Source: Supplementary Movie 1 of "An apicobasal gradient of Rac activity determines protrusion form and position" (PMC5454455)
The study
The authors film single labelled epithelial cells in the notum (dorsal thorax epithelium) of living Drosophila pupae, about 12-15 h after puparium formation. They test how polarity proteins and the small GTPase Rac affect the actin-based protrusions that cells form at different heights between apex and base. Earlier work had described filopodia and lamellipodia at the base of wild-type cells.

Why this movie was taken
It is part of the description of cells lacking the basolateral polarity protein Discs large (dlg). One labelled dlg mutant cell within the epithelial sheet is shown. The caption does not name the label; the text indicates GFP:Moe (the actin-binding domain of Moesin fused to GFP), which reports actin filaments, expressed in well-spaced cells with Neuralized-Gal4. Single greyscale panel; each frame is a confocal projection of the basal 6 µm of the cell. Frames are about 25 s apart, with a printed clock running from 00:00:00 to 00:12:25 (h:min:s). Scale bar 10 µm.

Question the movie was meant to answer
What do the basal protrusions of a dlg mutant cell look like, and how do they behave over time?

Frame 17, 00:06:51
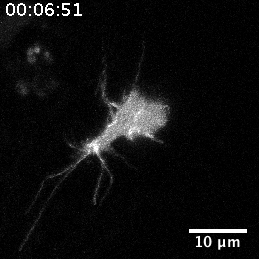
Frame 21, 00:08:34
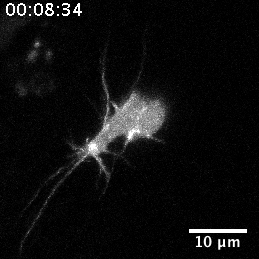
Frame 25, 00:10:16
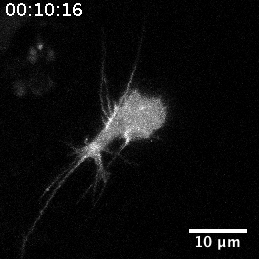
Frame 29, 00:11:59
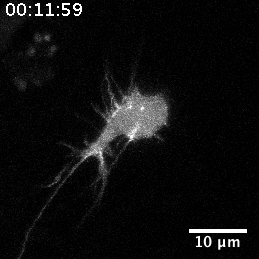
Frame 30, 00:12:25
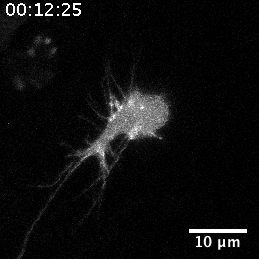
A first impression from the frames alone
A persistent actin strand appears to bridge two parts of the same cell and draw its root into a cone. Seen: after the patch compacts, a nearly straight strand spans lobe to fork from frame 21-22 onward, enclosing a gap. Its root becomes tapered and bright in frames 23-28. In frames 29-30 the root signal lengthens into the lobe, and a second strand appears near it. Inference: this looks like self-contact, a tethered and possibly tensile link between two basal regions of one cell, rather than a free exploratory filopodium. It may also be simple overlap in the projection, or a foot filopodium attached to the lobe.

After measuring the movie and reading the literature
Protrusion seems to bridge its own cell
In one mutant fly epithelial cell, a thin actin-rich finger spans two parts of the cell's own base for nearly four minutes, but flattened images cannot show whether it touches or passes over, no pull was detected, and normal cells show similar loops.

The test that would decide this cannot be run. Every frame is a flattened view of 6 µm of depth, so whether the strand touches the foot or passes above or below it is unknown. There is no cut and no myosin image, so tension is untested too.

What is seen: the base of this one dlg cell has a rounded lobe and a spiky foot. At frame 20 a bright bump sits on the lobe edge. From frame 21 a strand leaves it toward the foot's forked stem, about 6.4 µm away, and is present in 10 of 10 frames to the end, 3 min 51 s. Its lower half is faint until about frame 24. The tapered root and a late second line are also there.

Does it end at the fork? A new line appears beyond the fork from frame 24-25. It continues the strand in 3 of 6 frames (25-27, within 4 degrees and 2 pixels) but not in 3 of 6 (28-30, 14-21 degrees and 6-11 pixels off). The two angles do not move together. So a single passing filopodium fits the first half; the second half needs a bend at the fork, a hold there, or a separate foot branch. A different foot filopodium that crosses the strand lengthens and shortens past the crossing (1.9, 3.3, 1.6 µm in frames 24-26), so that crossing, at least, is not fixed.

Does it pull? The root was as bright, relative to the lobe, in frames 10-11 as at frame 25, before any strand. The stem moves slightly away from the lobe, then back, with the whole foot hub shifting too. The later move is in the direction a pull would give, but cannot be separated from that shift. I find no support for a tether that makes the cone, and a filopodium base looks the same.

Is it special to dlg? No evidence for that. The wild-type movie has two similar bridges, one released after three frames, and the lgl cell has crossing protrusions and loops. The paper's own wild-type Fig. 2a'' shows a nearly closed loop in a single confocal section. That speaks against dismissing all such bridges as overlap, and against novelty.

The paper reports normal dlg basal filopodia and, in the passages read, does not discuss contact within one cell. The nearest paper opened, PMC6369551, reports physical contacts between basal protrusions of this tissue and recoil of the network on cutting. What remains is one timed example, with contact unproven. The z-planes of frames 24-30 would settle it.

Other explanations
(a) Real contact between two parts of one cell, held without measurable pull: about 30%. For: apparent span in all later frames; kink at the fork in frames 28-30; single-plane loop in wild type. Against: collinear line beyond the fork in frames 25-27; contact plane unknown. (b) Tensile tether drawing the root into a cone: about 4%. For: strand straight in frames 24-25 and 27-28 (residual 0.45-0.79 px); tapered root; stem centroid moves 99.8 to 103.0 px towards the lobe side in frames 25-30. Against: root bright before the strand; stem first moves away (101.4 to 99.8, frames 21-25); the later move comes with a whole-hub shift of 94 to 99 px. (c) Foot filopodium attached to the lobe: about 10%. For: the far line could be a foot branch; fork prong is kinked towards the gap in frames 22-23. Against: stub and brightest part at the lobe; kink present in frames 15-19. (d) Noise or display artefact: about 1%; 28-54 background s.d. in 10 of 10 frames.

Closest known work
PMC6369551 (opened by keyword): nearest. Same cell type, same kind of actin label; basal protrusions cycle with a period of about 10 min, reach about 10 µm, change shape in a way reminiscent of buckling, physically contact, and the basal network recoils after laser cutting. Differs: contacts discussed are between cells; no dlg. PMC10511103 (opened by keyword): Scabrous on basal filopodia; passages returned show no self-contact. PMC6689027 (abstract only): filopodia pulling on matrix. PMC5454455 (source, opened): pictures a loop in wild type without comment. Left as new: at most a timed description of one apparent same-cell bridge in one dlg cell, with contact unproven.

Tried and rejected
Pass-through as a near-certain reading: narrowed, because strand and far line align in only 3 of 6 frames; my earlier windowed fits constrained the far line and made frame 28 look better aligned than it is. Root brightening as a tension readout: root bright before the strand. Stem displacement: small and mixed with hub drift. Tip arrival along the lower half of the path: not usable, another filopodium and the stem overlap it. Far-line fits in frames 21-24: they pick up existing foot prongs. The crossing filopodium's length was measured along x in a fixed window and is approximate.

